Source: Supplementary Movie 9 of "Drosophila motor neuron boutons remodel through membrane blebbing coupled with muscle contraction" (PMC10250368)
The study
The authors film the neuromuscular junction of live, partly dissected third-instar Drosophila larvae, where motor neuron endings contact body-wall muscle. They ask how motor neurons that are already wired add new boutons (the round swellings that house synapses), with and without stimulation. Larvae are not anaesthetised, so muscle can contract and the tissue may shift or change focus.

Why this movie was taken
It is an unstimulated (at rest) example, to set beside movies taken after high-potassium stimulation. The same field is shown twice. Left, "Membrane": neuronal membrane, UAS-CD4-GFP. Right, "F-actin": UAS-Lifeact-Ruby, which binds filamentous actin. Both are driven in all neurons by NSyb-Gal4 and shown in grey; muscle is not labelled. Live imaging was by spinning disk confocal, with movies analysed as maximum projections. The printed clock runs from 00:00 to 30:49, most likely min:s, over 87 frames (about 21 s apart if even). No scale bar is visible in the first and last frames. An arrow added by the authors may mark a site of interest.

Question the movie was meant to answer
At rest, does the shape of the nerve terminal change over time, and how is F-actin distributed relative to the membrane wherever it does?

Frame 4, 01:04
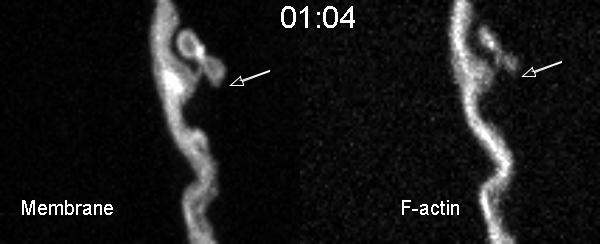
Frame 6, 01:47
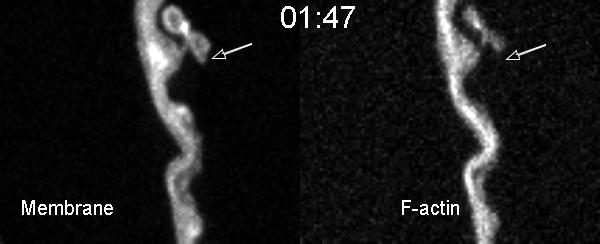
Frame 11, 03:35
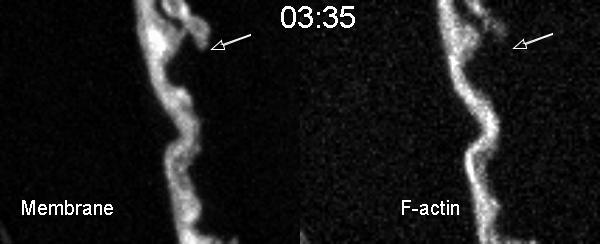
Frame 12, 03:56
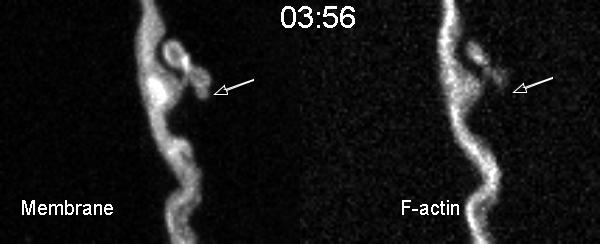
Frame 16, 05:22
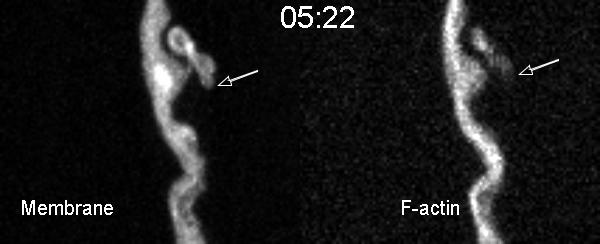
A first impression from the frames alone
A resting bouton pushes out a bud that is nearly free of Lifeact while it extends. Seen: without stimulation the outer bouton becomes angular by 00:21, forms a blunt tip by 01:04 and a rounded bud by 03:56. It gains little length after about 07:10. CD4-GFP outlines the bud while Lifeact stays mostly in the parent, with no bright front. The inner bouton and main process do not lengthen similarly. Known: filopodial extension normally has dense actin at its front, while blebs extend with little actin. Inference: pressure-driven bulging fits best. The tapered start and the minutes-long extension are unusual for a classic bleb, so this may be a slow bleb or a mixed mode.

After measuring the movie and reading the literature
Resting nerve ending grows an actin-poor bud
Without stimulation, one swelling on a fly motor nerve ending pushed out a rounded bud over about six minutes with little actin in it, and the study's authors already publish and plot what appears to be this same event as an example of blebbing.

A motor nerve ending at rest can change shape within minutes. In this movie, one event of one, the outer of two small boutons starts round, turns pointed and grows a rounded bud. After aligning frames to neighbouring structures, the tip advances about 10 pixels, roughly 1 µm by eye from the figure's scale bar. It slows with a time constant of 3.2 minutes and stops lengthening by about 7 minutes. The bouton then widens; its projected area rises 38% over the movie while the inner bouton does not grow. Tilting into view is unlikely but cannot be excluded without stacks.

The bud is actin-poor rather than actin-free. Its Lifeact-to-membrane ratio is about 0.17, against 0.43 in the parent. All rims are low, so I compared pixels at equal depth from the outline: the bud still has about half the parent's ratio, at three thresholds. The earliest frames offer few pixels. Aligned to the tip, Lifeact rises steadily backward, and a synthetic front added to the same frames was recovered. A weak or brief front remains possible. Late in the movie the bud core nearly matches the parent.

Two results weaken a stronger reading. Lifeact in the non-growing inner bouton also dipped while the bud grew, so the parent's early decline is not specific. And nothing here tests pressure: that it drives the bud is inference. Low-actin, bleb-like growth or elongation remains the best reading. The suggestion that the pace is unusual is not supported: the paper's median formation time is 5 min 38 s, with slow examples beyond 20 minutes.

Among four other movies with an actin channel, a growing bud was actin-poor in two, measured in Movie 7 and by eye in Movie 6; both were stimulated. Movie 5 shows a similar slow, tapered bud at rest, without an actin channel.

The source paper already has this. Fig. 2f,g and Supplementary Fig. 6c appear, by shape, to show and plot this very event, with F-actin in the new bouton well below the mother's. The text reports membrane growth without prominent actin at rest, and lower actin at the edge than the base in most of 53 boutons; Supplementary Fig. 9 also shows the minority that differ. Earlier work reports budding over minutes under stimulation. What is left as new is method checking only. The finding is real and already published.

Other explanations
Rivals overlap and do not sum to one.
1. Pre-existing lobe tilting into view or focus change: about 7%. For: single field, maximum projection, moving tissue. Against: smooth slowing growth across large jumps, stable neighbours, outer CD4-GFP up 29%. Not excluded without stacks.
2. Low Lifeact only from thin edges or sensitivity: about 10% as the whole cause. For: all rims are low. Against: bud about half the parent at equal depth, all thresholds; the same bud later nearly matches the parent in its core. Weakness: early frames give few pixels.
3. Weak or brief actin-driven front: about 12%. Against: a moderate synthetic front was recovered. Not excluded: fronts thinner, dimmer or shorter than 21 s.
4. Passive reshaping with no new volume: possible, perhaps 20%. For: total Lifeact about flat; response to reviewers describes buds that resolve into mother elongation. Against: projected area and CD4-GFP rise. Volume was not measured.

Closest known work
PMC10250368 (opened; source paper): same event by shape, same channels, same conclusion. Left as new: only method checks (registration, depth matching, injection control), no new biology.
PMC6709223 (opened in passages; eNeuro 2019): new boutons form by filopodia first or by rapid budding over minutes under stimulation; same timescale, but activity-driven and a vesicle marker, not Lifeact.
PMC3989058 (not opened; abstract opening only): review of pressure-driven blebs in migrating cells.

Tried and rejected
Apparent mid-movie retraction (8:36-11 min): crop-edge registration artefact, gone with a local template. Arrow: kept outside the bud masks by a column limit. Bleaching: main-process signal 74-85 (membrane) and 74-88 (Lifeact), no steady decline. Threshold choice: sign unchanged at 25, 40, 55. Inner bouton Lifeact 48, 37, 64: outside the claim, focus not excluded, not pursued.

